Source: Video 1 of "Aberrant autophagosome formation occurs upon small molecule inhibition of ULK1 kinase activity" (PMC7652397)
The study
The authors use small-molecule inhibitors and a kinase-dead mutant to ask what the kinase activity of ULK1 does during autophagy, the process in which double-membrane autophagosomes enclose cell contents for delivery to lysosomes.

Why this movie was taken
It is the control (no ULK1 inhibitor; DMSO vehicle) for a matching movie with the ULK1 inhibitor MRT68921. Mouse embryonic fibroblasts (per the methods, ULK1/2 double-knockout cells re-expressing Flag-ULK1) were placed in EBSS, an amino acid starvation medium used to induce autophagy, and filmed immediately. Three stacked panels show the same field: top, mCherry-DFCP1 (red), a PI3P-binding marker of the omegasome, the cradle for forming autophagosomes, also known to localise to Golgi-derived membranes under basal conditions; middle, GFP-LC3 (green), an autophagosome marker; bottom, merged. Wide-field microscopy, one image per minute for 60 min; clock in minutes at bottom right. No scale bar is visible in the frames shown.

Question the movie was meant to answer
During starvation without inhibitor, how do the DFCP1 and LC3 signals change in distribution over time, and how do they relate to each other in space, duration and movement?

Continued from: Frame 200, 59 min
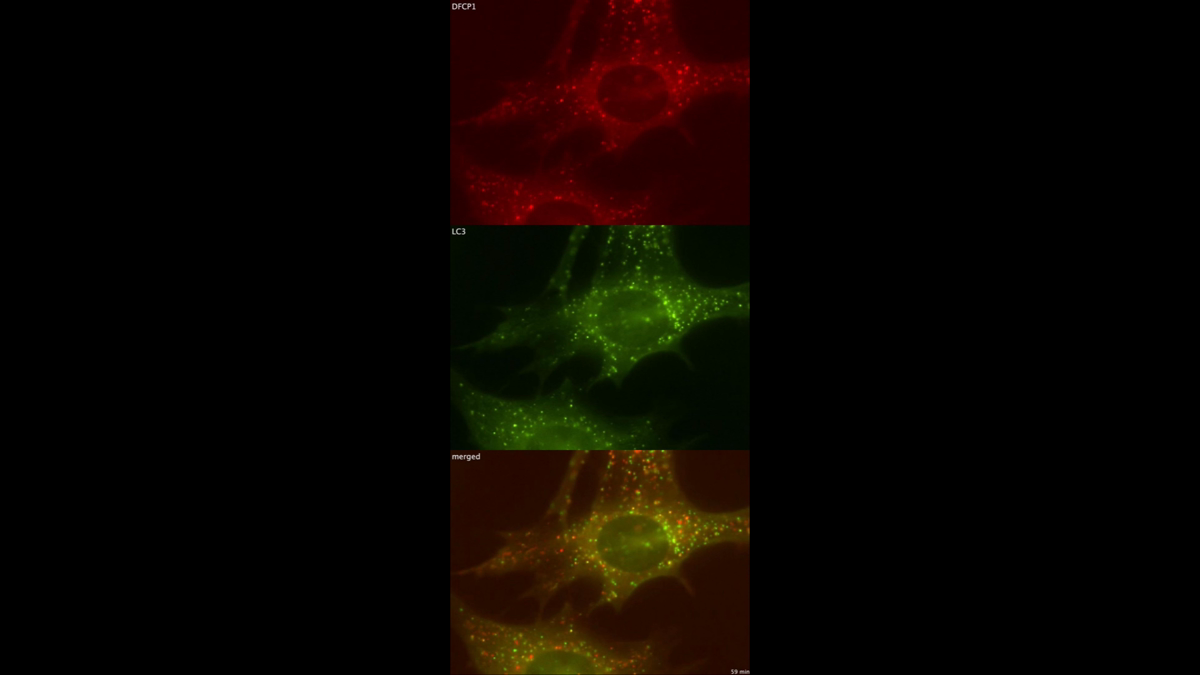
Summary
Amino acid starvation is known to activate ULK1 and, through VPS34, PI3P production on ER-associated membrane. DFCP1 binds this PI3P at omegasomes, and LC3 is lipidated onto the phagophores growing there. At 0 min the fibroblast held mostly diffuse LC3 with scattered puncta, while DFCP1 already marked many spots, probably including Golgi-derived membrane. LC3 puncta changed little in number for about 15 min but concentrated at one nuclear edge facing a process. Their number then rose from about 120 at 16-19 min to about 180 at 40 min, surrounding the nucleus, with little further gain. DFCP1 spots stayed near 150-160 throughout. At the busy edge DFCP1 brightened around 9-13, 17-25 and 50-54 min, with a weaker rise around 38-41 min; each time it eased while LC3 persisted, consistent with overlapping rounds of omegasome formation. Formation and clearance may have approached balance after 40 min, but clearance was not measured because no lysosomal marker was present.

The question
The movie largely answers it. LC3 shifts from mostly diffuse to many puncta, mainly between 16 and 40 min, while DFCP1 is punctate from the start and mainly redistributes. In space, about 40% of LC3 puncta coincide with DFCP1 at any time, against about 6% by chance, and the busy edge gains and loses this overlap. In duration, two sites show the full sequence. At the arrowhead DFCP1 lasts about 23-27 min and its LC3 punctum continues to about 37 min; over the nucleus DFCP1 lasts about 45-50 min and LC3 continues to 59 min. Among 95 LC3 puncta followed for at least eight minutes, 74% carried DFCP1 in their first minute and 34% seven minutes later, against about 10% at offset positions. DFCP1 lifetimes of five to six minutes match starved U2OS cells [PMC10329651]. In movement, LC3 puncta stepped about equally far per minute with and without DFCP1, but one-minute sampling and crowding lose fast movers, so departure from omegasomes is not settled. Whether LC3 arrives after DFCP1 is also below the time resolution. Any effect of ULK1 activity requires quantified comparison with the inhibitor movie.

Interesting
1. DFCP1 returns repeatedly to one nuclear edge. This could mark a specialised ER region that is reused, or simply membranes gathering near the nucleus. Recurrence is fairly sure; its cause is not. Fast three-dimensional imaging with ER, centrosome and Golgi markers, with and without nocodazole, would help.

2. The neighbouring cell's large DFCP1 cluster breaks into smaller bodies mostly within the first 15-20 min, as its LC3 puncta begin to multiply; the large body in the process above the nucleus also becomes smaller. A basal, perhaps Golgi-derived DFCP1 pool might be released to supply omegasomes. The steady DFCP1 background argues against bleaching, but movement or focus could explain it. Confidence is low. Photoconvertible DFCP1 with a Golgi marker, plus fed controls, would test it.

3. Diffuse LC3 over the nucleus falls by about a third, more than in the surrounding cytoplasm, so their ratio drops from about 1.6 to 1.2. Uniform bleaching alone would not shift this ratio. Nuclear LC3 might move out to supply lipidation, as reported for silkworm Atg8 [PMC8166822], but starvation had only modest effects on the ratio in COS-7 and HeLa cells, where exchange was slow [PMC2843706]. Haze from crowded puncta or a change in cell thickness could also lower it. Confidence is low. Lipidation-deficient LC3, confocal sections and photobleaching of one compartment would separate these.

